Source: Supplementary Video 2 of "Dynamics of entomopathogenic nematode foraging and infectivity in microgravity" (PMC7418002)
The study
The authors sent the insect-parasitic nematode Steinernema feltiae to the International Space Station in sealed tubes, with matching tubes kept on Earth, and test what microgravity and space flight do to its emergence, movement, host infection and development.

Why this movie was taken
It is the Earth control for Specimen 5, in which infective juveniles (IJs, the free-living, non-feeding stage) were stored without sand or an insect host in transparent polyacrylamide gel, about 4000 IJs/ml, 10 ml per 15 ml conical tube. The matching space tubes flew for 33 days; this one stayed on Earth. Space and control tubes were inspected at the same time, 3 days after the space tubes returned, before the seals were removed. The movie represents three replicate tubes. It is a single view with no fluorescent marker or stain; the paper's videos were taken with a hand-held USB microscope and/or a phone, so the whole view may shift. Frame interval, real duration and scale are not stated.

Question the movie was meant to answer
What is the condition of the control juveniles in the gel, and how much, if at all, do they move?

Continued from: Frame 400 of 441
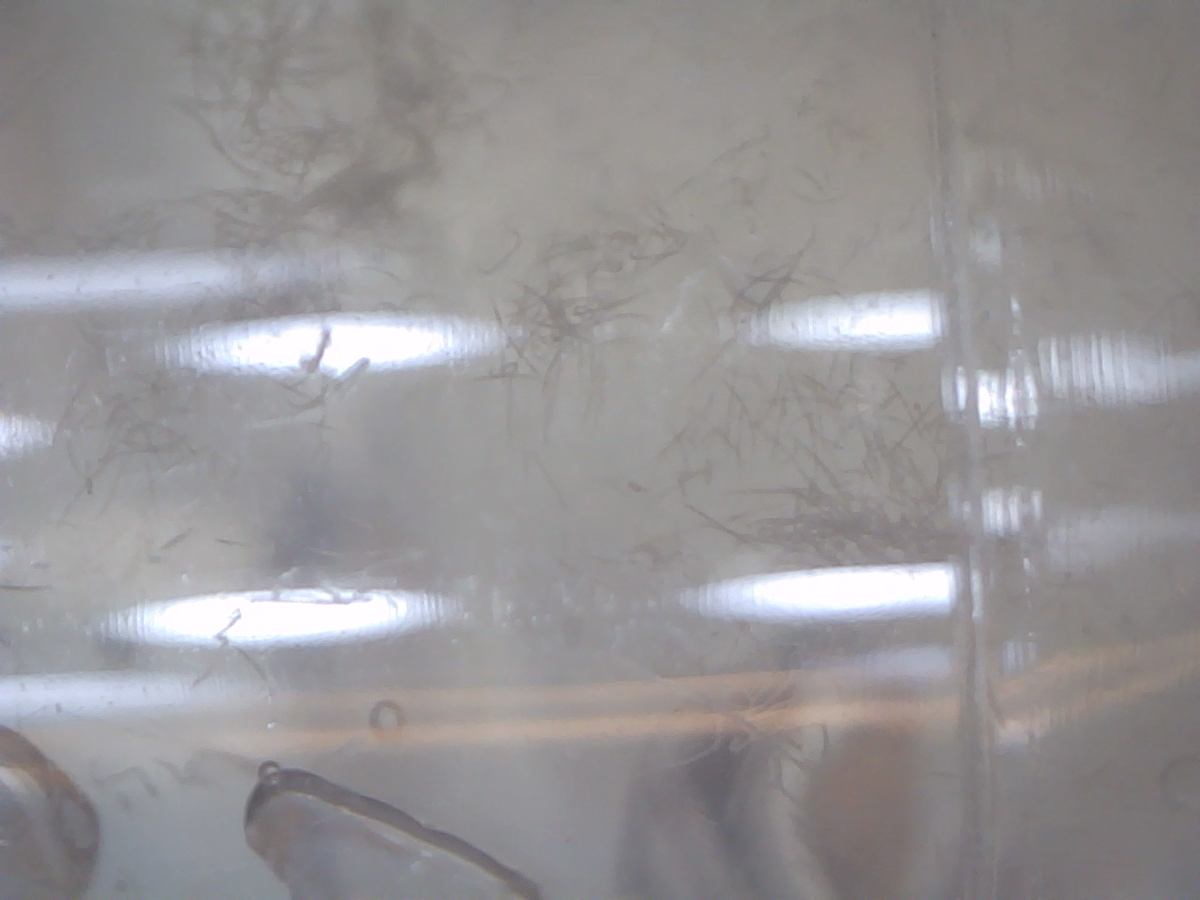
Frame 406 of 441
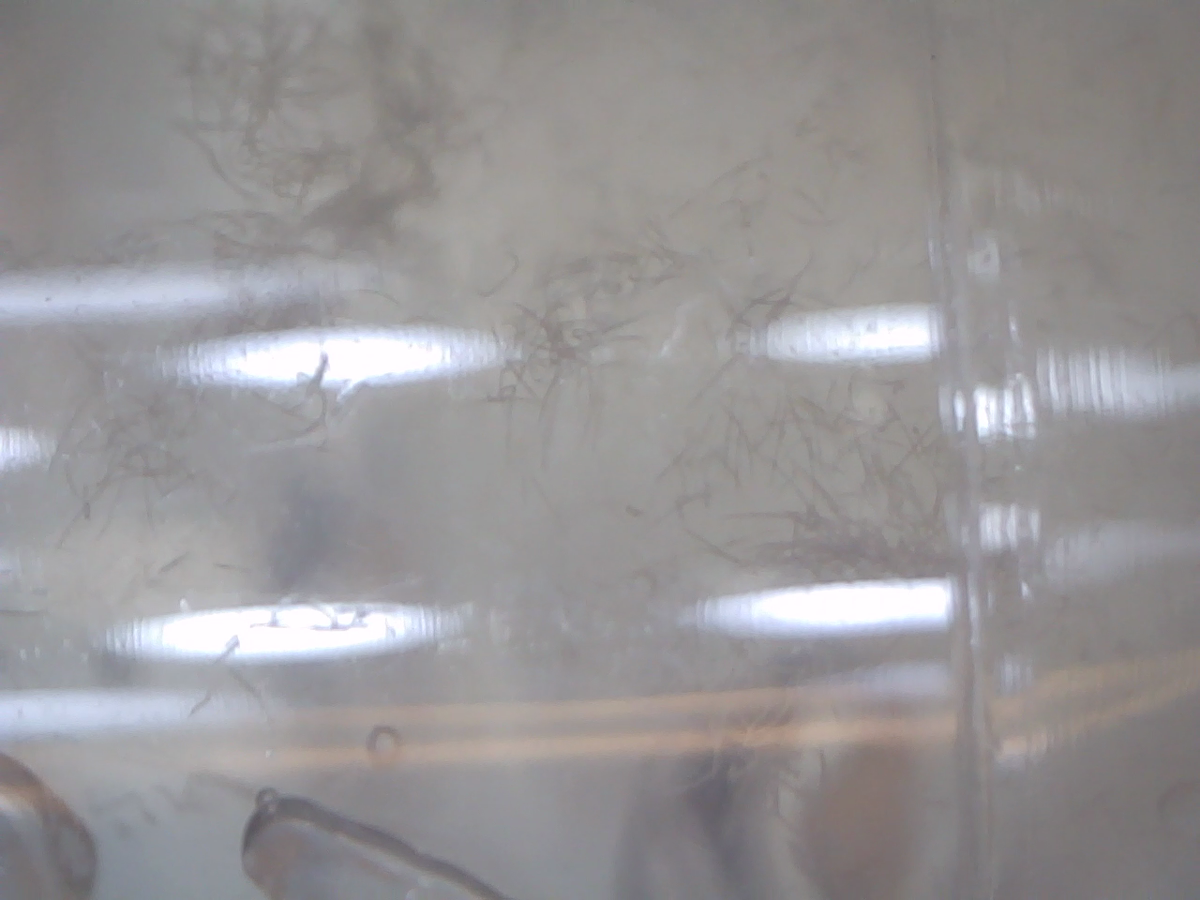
The steady spell ends with another tilt of the tube or camera, and no fast movement of a juvenile stands out from it. The tangles and gel voids barely move at first, then slide together in one direction at increasing speed, farther than the reflections do. Worms by the wall ridge keep their bends and crossings, as expected of animals held in the gel, and the thread that closed into a rod stays a rod.

The apparent change in the kinked thread at the lower reflection, which seems to open into an inverted V, coincides with its sliding to the far edge of the glare. I read this as exposure rather than bending; it may be two crossed threads. The thread below the upper reflection comes to look like a taller arc, and here too the glare edge uncovers part of it, so any bending cannot be separated from exposure. The hooked juvenile's fainter hook is probably a focus effect. Six frames are short beside the tens of frames taken by the bends just seen.

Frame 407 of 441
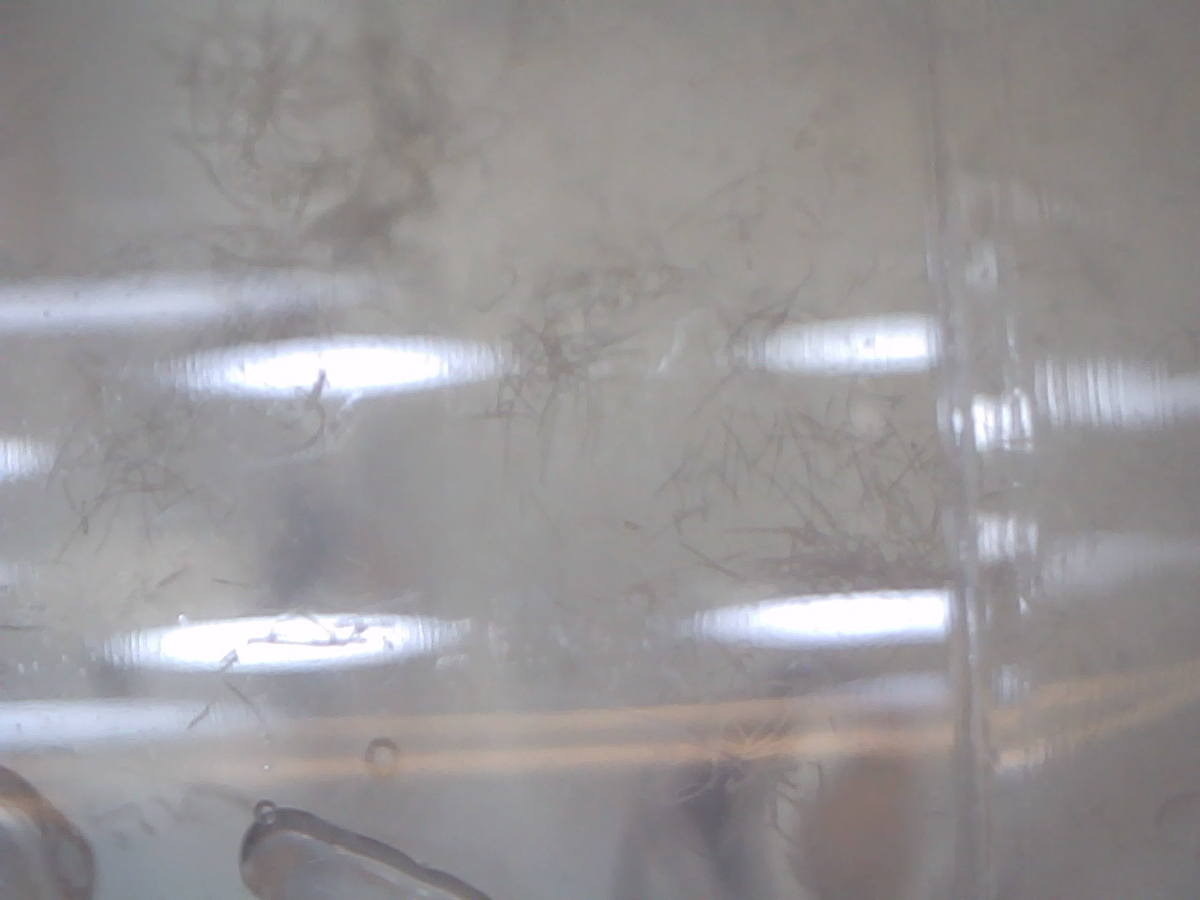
The juveniles show no movement of their own in this single frame step. The tangles by the wall ridge and farther from it keep their main bends and crossings as they slip the same way as the gel voids. The reflections now move almost as far, so most of this is a shift of the whole view, with perhaps a slight tilt.

The inverted V at the lower reflection keeps both arms, including the one that had just appeared, while its tip moves with its surroundings. That fits two objects exposed by the glare better than one worm bending. Curved threads near the lower voids, probably juveniles, look clearer while the far tangle softens, so focus has probably changed rather than worms gathering or dispersing.

One step can exclude only abrupt, large flexing. The slow bends seen in a few worms would not show here.

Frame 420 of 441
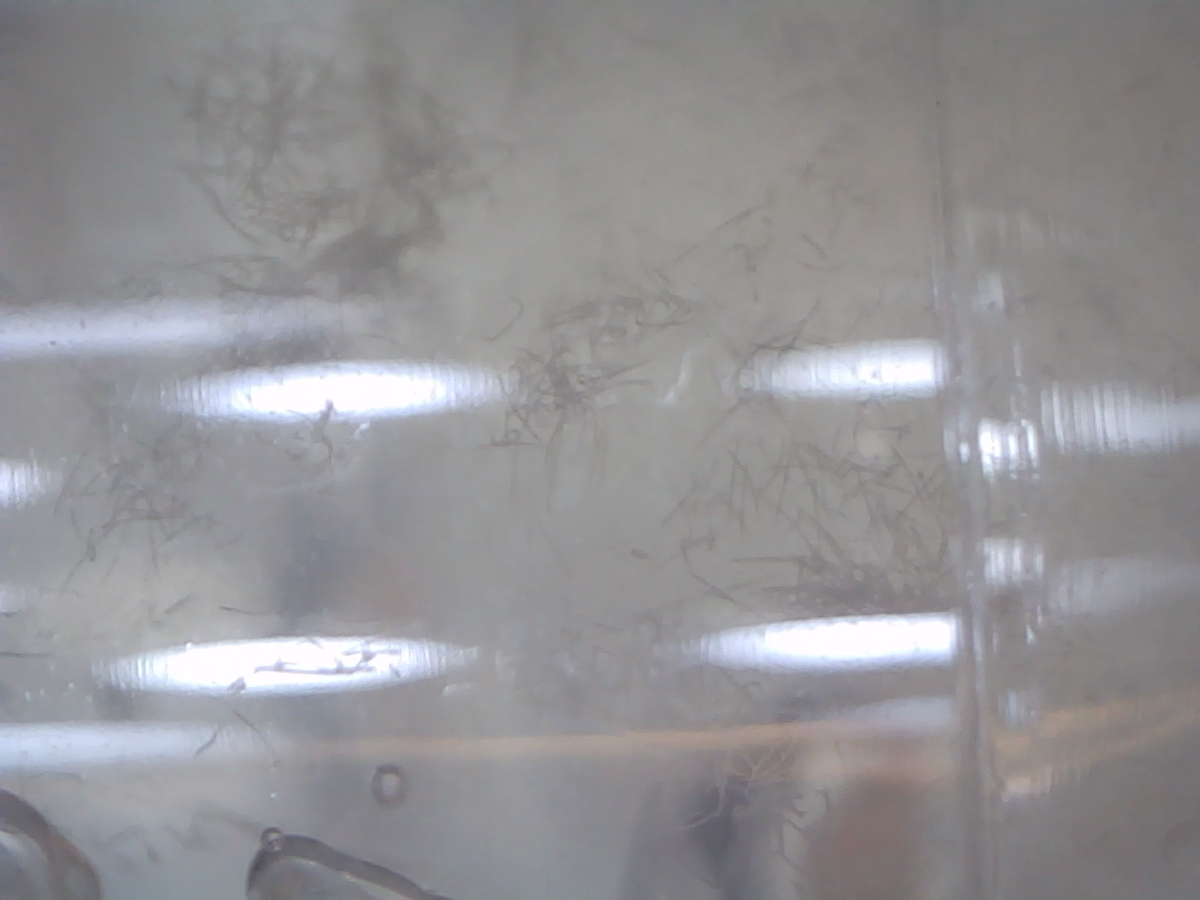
Most juveniles hold still as they slide slowly with the gel voids, but the curved thread below the upper reflection rounds from a tall arc into a nearly closed ring. The reflections shift by a similar amount, so the glare stays almost in place over it, and sharpening alone should not change its curvature; slow bending is the better reading, and it continues the reshaping seen there before the tilt. No body wave or crawl is seen elsewhere.

Focus returns to the tangles during the slide, and the hooked juvenile beside the far tangle shows its curve again. This supports a focus effect, not uncurling, as the cause of its earlier fading. The crossed worms beside the wall ridge also reappear in much the same arrangement.

The threads near the lower voids fade when the reflected band vanishes and become clearer when part of it returns, so lighting, not movement, governs their visibility. Held bends in the others still fit quiescence, gel restraint, low oxygen or death.

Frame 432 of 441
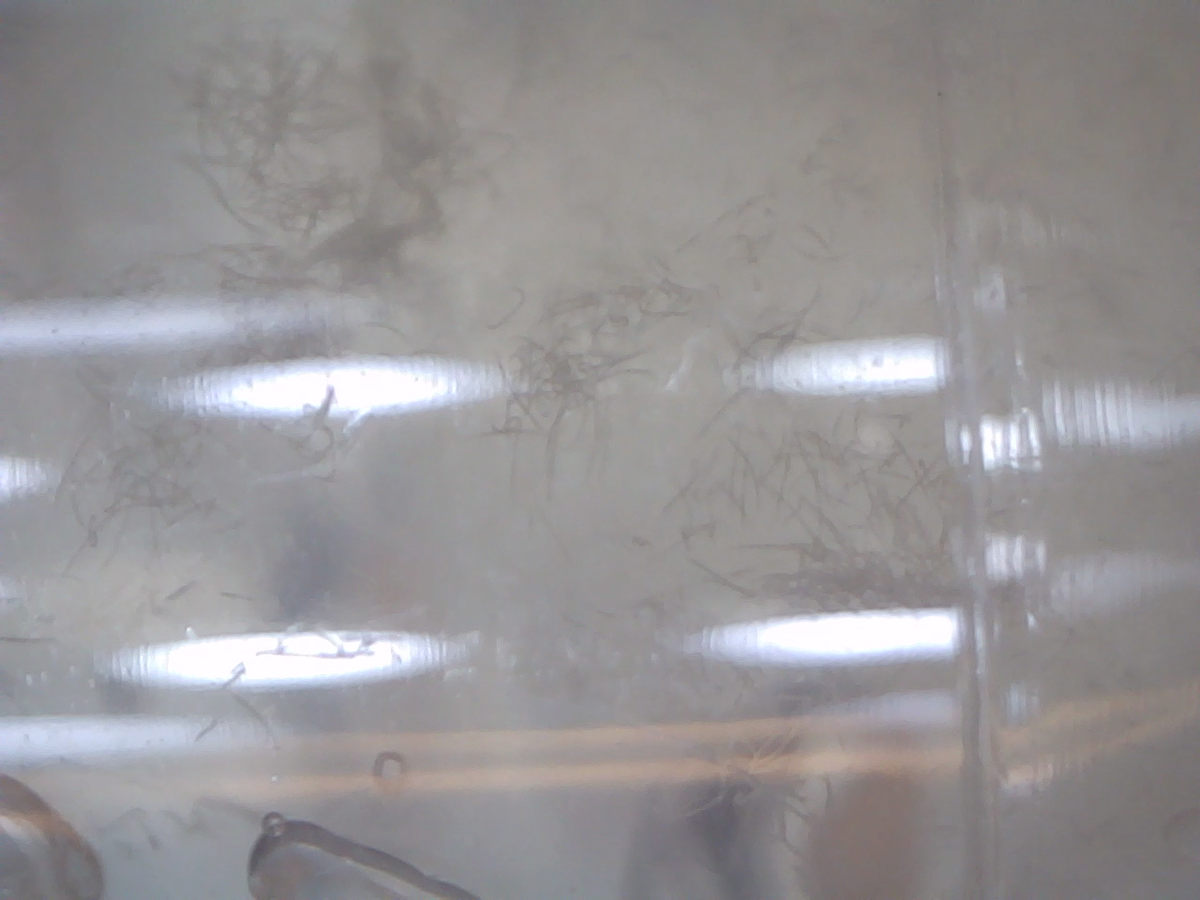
Most juveniles hold their posture through this stretch. They stay almost in place for most of the interval, then ride a short way with the gel voids at the end, slightly farther than the reflections do, as in earlier small tilts. The hooked juvenile beside the far tangle keeps its hook, and the crossed worms by the wall ridge keep their arrangement. No crawl or head swing is seen.

The thread below the upper reflection, which had rounded into a ring, now holds that curve. A juvenile can stop partway through a bend and keep the posture, with or without muscle tension, because the gel supports it, so the pause does not undo the evidence for bending. The small loop at the edge of the central tangle changes slightly more than its surroundings, but the late tilt makes that weak evidence. Intermittent, slow flexing by a few worms among many resting ones fits the longer steady spells. For the worms that never change, quiescence, restraint, low oxygen and death remain unseparated.

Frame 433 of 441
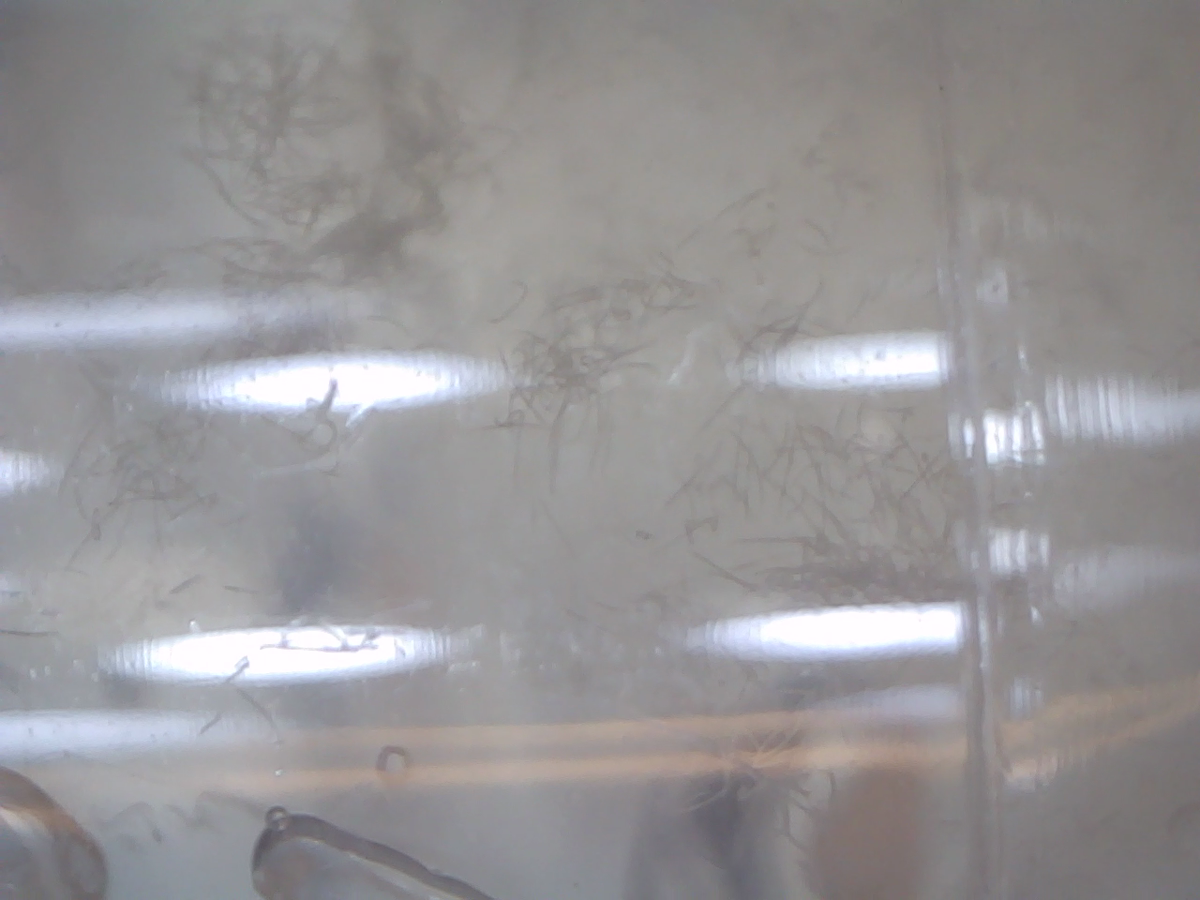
The juveniles show no movement of their own across this single frame step. The hooked juvenile beside the far tangle keeps its hook, and the crossed worms by the wall ridge keep their arrangement. Tangles, gel voids and reflections all slip the same way by a small, nearly equal amount, so this is mostly a shift of the view, with at most a trace of tilt.

The curled thread under the upper reflection keeps its open loop, and the crossed threads in the lower glare keep their angles. Two short, nearly straight threads lying apart from the tangles also hold their orientation. One of them is the former hairpin, which remains closed as a rod.

One step excludes only abrupt, large flexing. A slow bend would not show, so this adds almost nothing on what the still worms are doing.

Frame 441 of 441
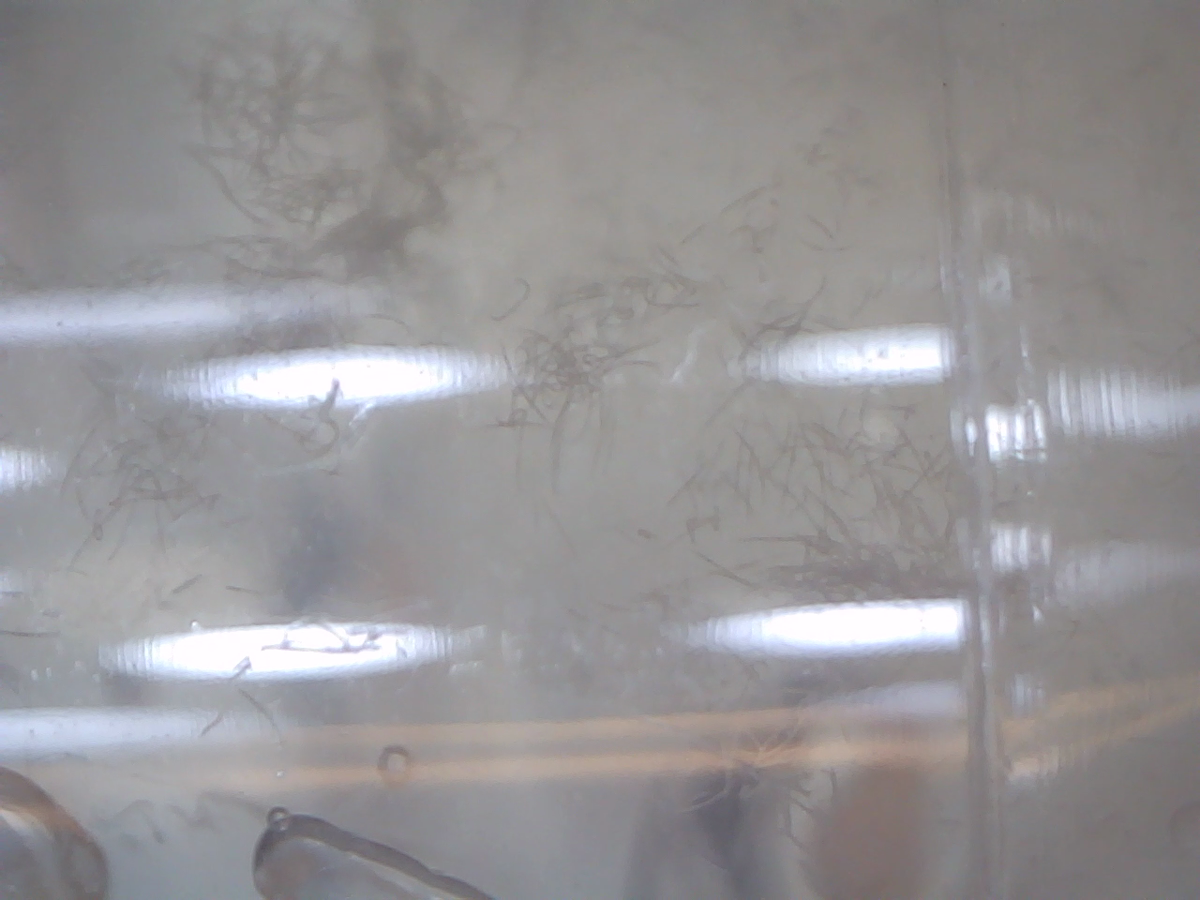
The juveniles end the movie with no clear body wave, head swing or crawl in these last frames. The hooked juvenile beside the far tangle keeps its hook, the worms by the wall ridge keep their crossings, and the two short threads lying apart hold their orientation. The gel voids barely move while the reflections slip very slightly, which fits a trace of tilt. The crossed threads in the lower glare look a little more open at its edge, but only as the glare shifts over them, so this is not good evidence of bending.

For this Earth control, the juveniles remain slender and apparently intact, many of them curved. Most show no self-driven movement, but a few have flexed slowly in place during the steadier stretches, so at least some are probably alive. Low activity that spares stored lipid is plausible for the rest, but gel restraint, low oxygen or death would look the same. Releasing the worms into water and gently touching them would help separate these.

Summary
Infective juveniles of *Steinernema feltiae* do not feed. They live on stored lipid, and they move by alternating dorsal and ventral muscle contraction against a pressurised body cavity and stiff cuticle. In this Earth control, hydrated gel surrounds them and no insect is present. At frame 1 the juveniles are slender, apparently intact and unevenly grouped in loose tangles, with many curved or bent.

Most keep their posture to frame 441, and none is seen to crawl away. A few bend slowly in place. A thread of the central tangle and some worms of the upper tangle shift over frames 1–37, upper-tangle threads rearrange again over 252–300, and the clearest changes come in 345–400 with the gel almost fixed: a hairpin-shaped thread closes into a rod, a small loop at the edge of the central tangle shrinks and tips, and a looped thread below the upper reflection opens. Tangles and gel voids move together whenever the tube or camera is shifted; between 184 and 235 they go out and return past their starting point, and the worms beside the wall ridge regain nearly the same appearance at matching angles while a few threads do not. So the gel carries the worms. Some apparent bending at moving glare is only exposure. Frame interval is unknown, so these times cannot be converted to seconds.

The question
The control juveniles look slender and unruptured, and many hold curves. They move very little: slow flexing at about four places, with the large majority still. The strongest evidence is frames 345–400, when nearby worms and voids kept their shape. At least some are therefore probably alive; the state of the still ones is not answered, because quiescence, gel restraint, low oxygen and death would look alike. In the matching space movie, many juveniles bend conspicuously within about 40 frames in the same type of gel, so movement of that size would have been visible here. Frame intervals are not stated, and these are single views of three replicates each, so the contrast is strong by eye but not a measured rate.

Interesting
First, activity is patchy: a few worms flex while their neighbours do not. It could mean resting juveniles with occasional arousal, local differences in gel or oxygen, or many dead worms among a few living ones. I am fairly sure of the slow bending, unsure of its cause. In other work *S. feltiae* migrates through a different hydrogel and still responds to odour after long storage (PMC7468948), and it disperses much less without host-cadaver pheromones (PMC7109026), so quiescence is plausible. Measure oxygen in the sealed tubes, make timed recordings on a fixed stand, then release worms into water, touch them and count responders.

Second, the control appears less active than the flown tube. Flight, vibration, temperature history or worm density could each cause this, and lower activity could mean either saved lipid or poorer health. My confidence in the difference between these two movies is high, but in its cause low. Record all replicates at the same frame rate and temperature, and compare activity with lipid content and survival.

Third, the juveniles lie in patches separated by nearly empty gel. *S. feltiae* aggregates in sand in other work (PMC10940270), but poor mixing or confinement to gel cracks would also produce patches. The patchiness is clear, its origin a guess. Image tubes from loading onward, using heat-killed juveniles and inert worm-sized fibres as controls.

